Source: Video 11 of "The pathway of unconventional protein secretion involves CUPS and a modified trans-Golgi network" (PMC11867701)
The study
The authors use budding yeast to study how proteins without a signal sequence are secreted during starvation. They ask what Golgi and trans-Golgi network (TGN) proteins do in forming CUPS, the compartment for unconventional protein secretion, marked by Grh1.

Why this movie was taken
To follow CUPS and TGN-marker membranes together in living cells, starved (2% potassium acetate) for 1.5 h. Magenta is Grh1-2xmCherry (CUPS). Green is GFP-Tlg2, a t-SNARE of the early TGN, according to the caption; the main text instead describes this video as showing Drs2, a TGN lipid flippase, so the green marker is not fully certain. Imaging is by super-resolution confocal live microscopy (SCLIM), with optical sections 100 nm apart, deconvolved and shown as a 3D rendering. It is a single panel with X, Y, Z axes; the viewing angle and magnification differ between the first and last frames. The caption gives 20-s intervals (the matching figure legend says 10 s), played at 20× speed. No clock or scale bar is visible in the two frames checked.

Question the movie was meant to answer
How do the Grh1 compartments and the green-labelled membranes behave relative to each other over time during starvation?

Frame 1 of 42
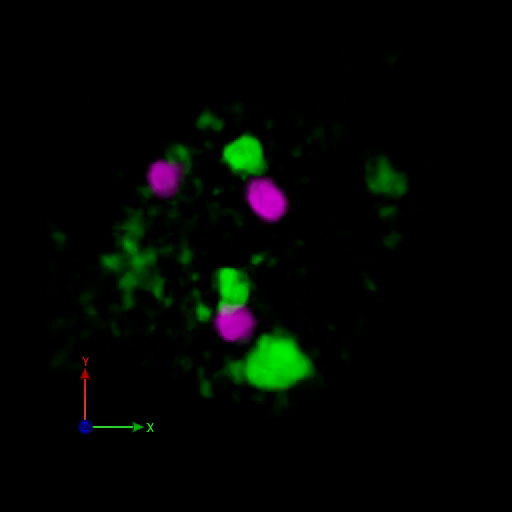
This is a budding yeast cell starved in potassium acetate for 1.5 h, a condition under which some proteins lacking a signal sequence are secreted without following the usual ER-to-Golgi route. In growing yeast, Golgi cisternae are unstacked and scattered, and they mature from early to trans-Golgi identity. Grh1, the yeast GRASP protein, normally sits on early Golgi membranes and near ER exit sites. In earlier work, starvation gathers it into CUPS, a compartment of vesicles and tubules lacking typical Golgi enzymes. The second marker reports late Golgi membrane, either the SNARE Tlg2 or the flippase Drs2; the sources disagree. The movie asks whether these membranes merely pass CUPS or make contact and exchange material.

CUPS have already formed: Grh1 is concentrated in three compact, smooth bodies with little signal elsewhere. The TGN marker is more varied, with three bright, irregular bodies plus fainter patches and specks that may be small vesicles or endosomes, or partly deconvolution noise. The two membrane sets remain largely distinct but lie close together. One CUPS meets a TGN element with a thin shared zone, another nearly abuts its neighbour, and the third borders a faint patch. In this one view, depth overlap could mimic contact, so persistence over time will matter.

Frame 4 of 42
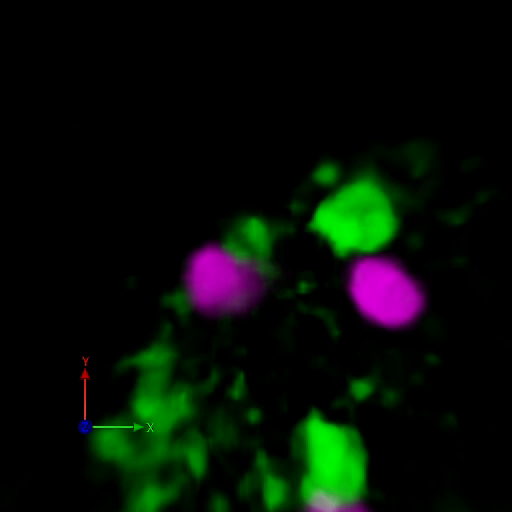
The membranes themselves show no convincing change. Even the faint TGN-marker specks and the thin curved thread between the CUPS keep the same arrangement as the view closes in, whereas small vesicles in a living cell would be expected to shift within 10–20 s. This is probably a single time point being magnified, so the apparent enlargement of both compartments is not growth, and the persistence of their contacts has not yet been tested.

The closer view does refine the anatomy. The CUPS at the cell's edge has a bright lobe and a dimmer shoulder, with a weakly labelled TGN patch resting against it and perhaps slightly overlapping the shoulder. That shoulder could be a second Grh1 membrane or just the deeper side of the same body. The neighbouring CUPS is still separated from its angular TGN partner by a very narrow gap, while the third keeps its shared zone. Grh1 and the TGN marker thus mostly occupy separate membranes, close enough for tethering or exchange, though neither is shown.

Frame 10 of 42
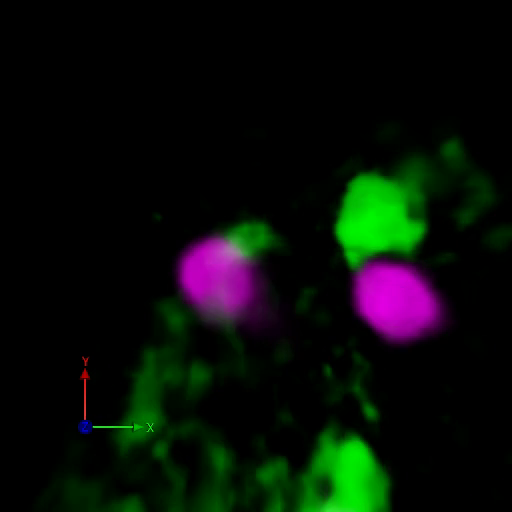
Time is now clearly advancing, because the small TGN-marker elements rearrange between successive views, and both pairs followed here stay close as they do so. The CUPS at the cell's edge keeps its TGN patch while that patch changes from a rod to a compact knob, a flattened cap and then a smaller remnant. The shared signal brightens, fades and spreads without steadily growing, so the contact persists over these time points but its extent varies. This fits tethering or repeated brief exchange better than progressive merging, though overlap in depth remains possible.

The neighbouring CUPS and its large TGN partner nearly touch, part again by a narrow gap, and now meet at a small TGN protrusion. Approach is therefore not one-way, and whether membrane passes across cannot be told.

Both CUPS remain smooth, rounded bodies while the TGN membranes remodel. In growing yeast, TGN compartments live for only a few minutes and late-stage TGN produces carriers (PMC6703704), so the TGN is probably the more dynamic partner, with Grh1 membranes comparatively stable.

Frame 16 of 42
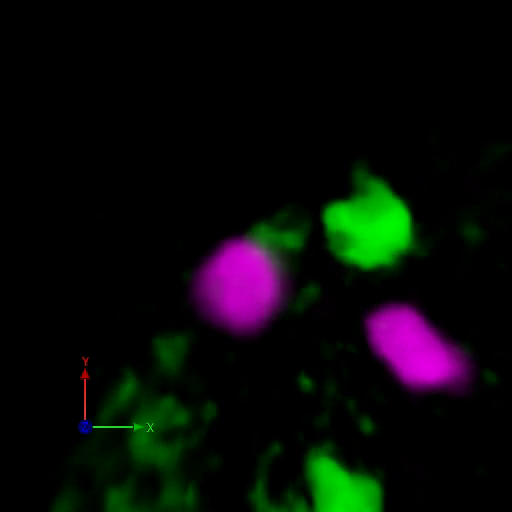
The second CUPS and its large TGN partner first show a narrow gap crossed by a faint strand of TGN signal, then meet along a broader face for about two time points. They begin to part at the next one and are clearly separated one time point later. The CUPS does most of the moving while the TGN body stays near its original place, so this is not simply drift of the whole cell. After parting, neither body carries the other's marker above background. This favours reversible contact over fusion, though small or unlabelled cargo could have passed unseen. A small TGN fragment lies beside the CUPS as they separate but cannot be followed afterwards; it may be a shed carrier or a passing one.

The CUPS is nearly round at contact, then becomes notched and ends as a rod about 1.8 times longer than wide. My earlier picture of CUPS as smooth, stable bodies was too simple: they can deform, perhaps under pull or by rearranging their tubules and vesicles, although rotation could contribute.

The CUPS at the cell's edge has a changing TGN patch, with overlap that brightens only briefly; at the next time point the patch is a small knob lying just clear of it. Contact therefore comes and goes at both CUPS.

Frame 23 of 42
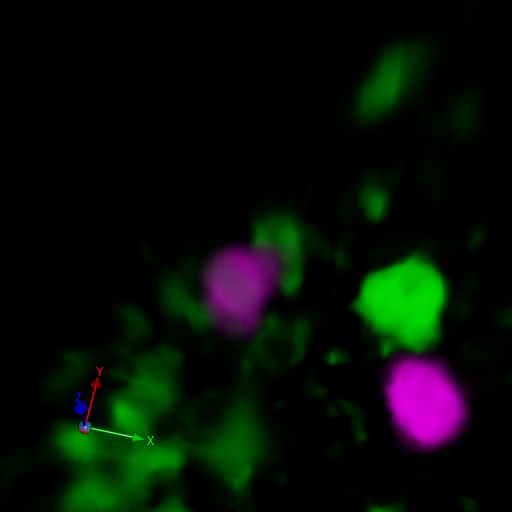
The second CUPS stays detached from its large TGN partner after their separation, and over the next five time points the gap widens further. Its rod shape shortens only partly, from about 1.9 to 1.6 times longer than wide, so the deformation is at most partly reversed here, perhaps as its tubules and vesicles rearrange.

The large TGN body extends points and side lobes, then rounds up within one or two time points, consistent with a cisterna forming tubules or carriers, although no release can be followed.

At the edge CUPS, the TGN signal goes from a faint cap to a bright, separate knob, then wisps, then a small patch. I earlier called this one persisting patch, but successive TGN elements visiting the same site would look alike.

The series then returns to its first time point, with every body and even the small specks in their opening arrangement, and the view starts to tilt. The second CUPS lying next to its TGN partner again is therefore their original position, not renewed docking, and its oval shape is the original one, not recovery. The dimmer edge CUPS likewise belongs to that first time point and the tilted rendering, so it shows no Grh1 loss or mixing. The recording itself covers 16 time points: 5 min at 20-s intervals or 2.5 min at 10 s.

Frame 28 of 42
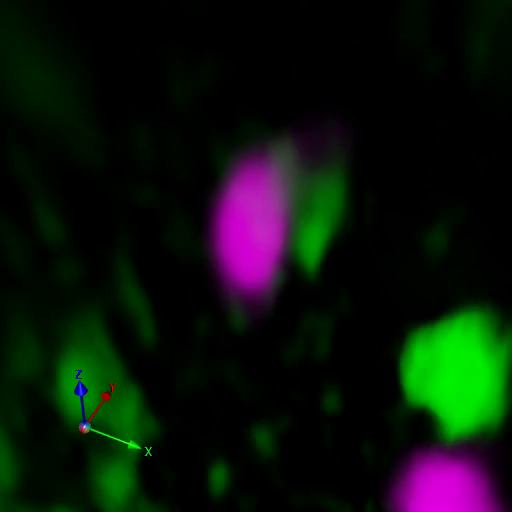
The same opening moments are now seen from the side, so this view tests in depth the contacts first seen from above. The first time point is held still, and there the edge CUPS has a slender TGN element alongside, separated by a narrow gap except near one end. Its earlier contact was thus real but small, with part of the apparent overlap coming from depth.

At the second time point the TGN element is a thicker wedge, with a pale zone bridging it to the CUPS and a faint Grh1 patch extending over its tip. The view from above also showed a bright shared spot between this CUPS and its TGN rod at that moment. Overlap from two angles makes close apposition at one site the best reading, while the main bodies remain distinct, so local contact or a thin Grh1 extension is more likely than fusion. Poorer depth resolution could widen this zone and exaggerates the CUPS's spindle shape.

The CUPS also brightens between these two time points in both views, while all the bodies shift together, so a focus change is likelier than Grh1 recruitment.

The large TGN body and the second CUPS lie close from both angles, so they are true neighbours in three dimensions, with a narrow gap at the second time point.

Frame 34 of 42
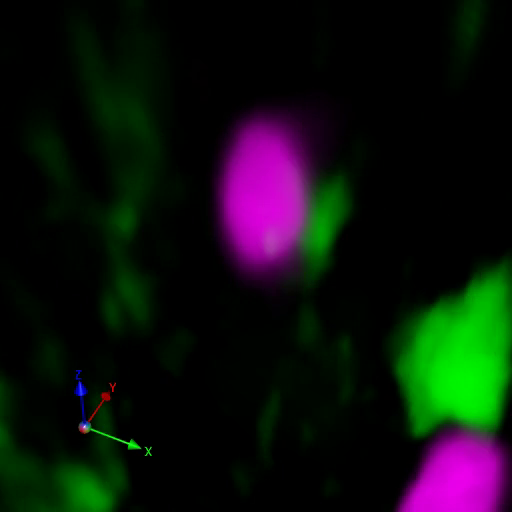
The side view replays the third to eighth time points, and it confirms that the second CUPS and its large TGN partner truly meet before they part. A narrow gap closes within one time point, when the view from above also showed them almost touching. The TGN body then curves over the CUPS, lifts partly away while a short point still reaches it, the same protrusion seen from above, and splits into two lobes. It settles onto the CUPS along a broad face for two time points and ends with a concave base over its tip. The broad contact appears in both views, so depth overlap alone cannot explain it. Such matching surfaces favour real docking, perhaps through tethers, and the pair touches more than once before separating. The two markers stay in separate bodies, so contact without visible fusion remains the better reading; transfer of unlabelled cargo cannot be excluded.

The edge CUPS has a TGN neighbour that turns from a smooth plate to faint strands, brightens, fragments and becomes a small wedge. The bridging zone and faint Grh1 extension fade, so the increased sharing was transient. Small pale spots come and go on the CUPS, possibly TGN carriers touching or overlying it.

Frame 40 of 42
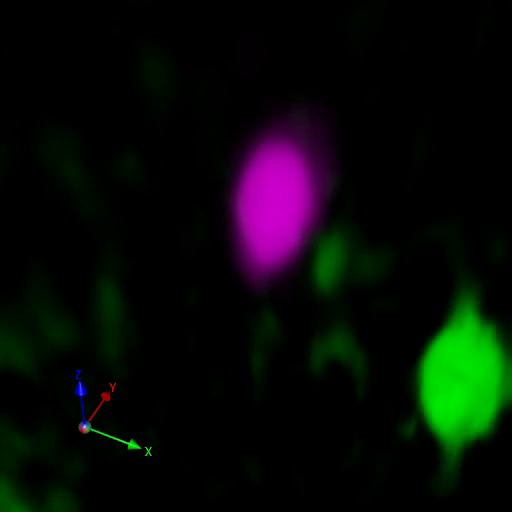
From the side, the second CUPS is seen making the departure already followed from above. A gap opens within one time point, and the CUPS then leaves this closer view over the next two or three. This is the same single undocking, and because the gap opens in both views it is real in three dimensions. The TGN body and the edge CUPS stay near their places, so the CUPS itself moves. The TGN's hollowed base rounds out as soon as the CUPS leaves, as expected if the hollow depended on contact, though this membrane reshapes constantly anyway. The TGN keeps its bright signal and gains no visible Grh1, again favouring reversible contact over fusion.

Left alone, the TGN body still sends out lobes and ends with a thin point at each end. Blur along the depth axis may lengthen these, but pointed extensions are also present from above at this time point, so some are probably real tubules. Remodelling therefore does not require visible CUPS contact.

The edge CUPS's TGN neighbour is clear of it at first, overlaps it with a brief pale zone, becomes a rod, then detaches and dims. The rod's detachment was visible from above as a separate bright knob, so this contact is intermittent and "persisting" was too strong.

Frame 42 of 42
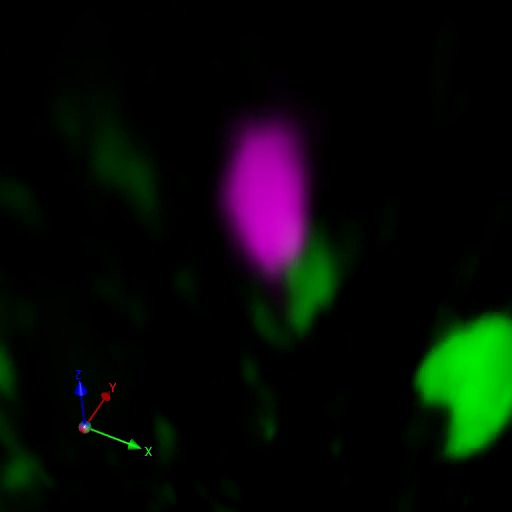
The edge CUPS regains contact with TGN membrane within two time points of the last detachment. From the side, the small TGN element beside it is replaced by a longer, forked one lying along its flank, then by a wedge pressed against its lower side, where a pale zone appears. The view from above showed a TGN patch against the same flank at both of these time points, so the neighbours are close in three dimensions. This could be the same element returning or a newly arrived one. The pale zone may be close apposition or depth overlap, and the rest of each body keeps its own marker.

The large TGN body loses its upper point, grows a side lobe and opens a deep notch with no Grh1 visible in it. The second CUPS is outside this close view but was well clear of the TGN body from above at this time point. This weakens my suggestion that its earlier hollow depended on CUPS contact, since the membrane can hollow by itself.

Over the 16 time points, each seen from above and most also from the side, CUPS and TGN membranes meet and part without visible merging. The second CUPS does not come back to its partner after leaving; only the edge CUPS regains a TGN neighbour. This fits transient docking, which could allow exchange, but transfer is not shown and chance encounters in a crowded cell are not excluded.

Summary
In this yeast cell, starved for 1.5 h, Grh1 is already concentrated in three compact CUPS lying among late Golgi membranes, which are marked by Tlg2 or Drs2 (the sources disagree). The movie shows one series of 16 time points twice: from above in frames 6 to 21, then, after returning to the first time point (frame 22) and tilting, from the side in frames 27 to 42. It spans 5 min at 20-s intervals or 2.5 min at 10 s. Two CUPS could be followed. The second CUPS touched its large TGN partner briefly, met it at a small point, pressed against it for about two time points (frames 12 and 13, again 33 and 34), and then left (frames 14 and 15, again 35 and 36) without returning. The edge CUPS had TGN elements beside it through most of the series, with brief detachments (frames 18 and 39) and renewed contact at the end. TGN membranes kept changing outline, while the CUPS held together but sometimes deformed. Neither lastingly gained the other's marker.

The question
The movie answers this partly. Grh1 compartments and TGN-marker membranes remain distinct but meet and separate. The clearest evidence is the second CUPS: both views show the same broad contact and the same departure, so neither is a depth illusion. Broad contact lasted about 10 to 40 s, after a period of close approach. At the edge CUPS, shared signal rises and falls together in the two views, and it is absent when the TGN element stands clear. Reversible contact without visible merging is the best reading. Membrane or cargo transfer is not shown, and chance encounters remain possible. One cell, with an uncertain TGN marker, cannot establish how general this is; in a companion movie with Drs2, a TGN membrane stays against one CUPS for many consecutive time points, so contact times vary.

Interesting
1. The second CUPS and its TGN partner touch more than once within about six time points, then part for the rest of the series. This could mean a weak tether that finally fails, or two neighbours jostling. Confidence is high for the final separation, moderate for repeated touching, low for a tether. Test: compare contact frequency and duration with randomised positions, then deplete candidate tethers.

2. The second CUPS is nearly round at contact, becomes notched and then rod-shaped as it leaves (about 1.1 to 1.9 times longer than wide by frame 17), and shortens only partly by frame 21. It may be pulled by an adhesive contact, or its tubules and vesicles may rearrange. Confidence is moderate for the shape change, low for the cause, since rotation could contribute. Test: faster imaging at equal resolution in all directions, with and without actin disruption, plus correlative electron microscopy.

3. The edge CUPS has TGN elements of changing shape at one side, including a separate knob (frames 18 and 39) and a new neighbour soon after. This may be a preferred site that successive carriers visit, or one remodelling element. Confidence is low. Test: photoconvert the TGN marker on one element and track it, while imaging a secreted cargo such as Acb1.

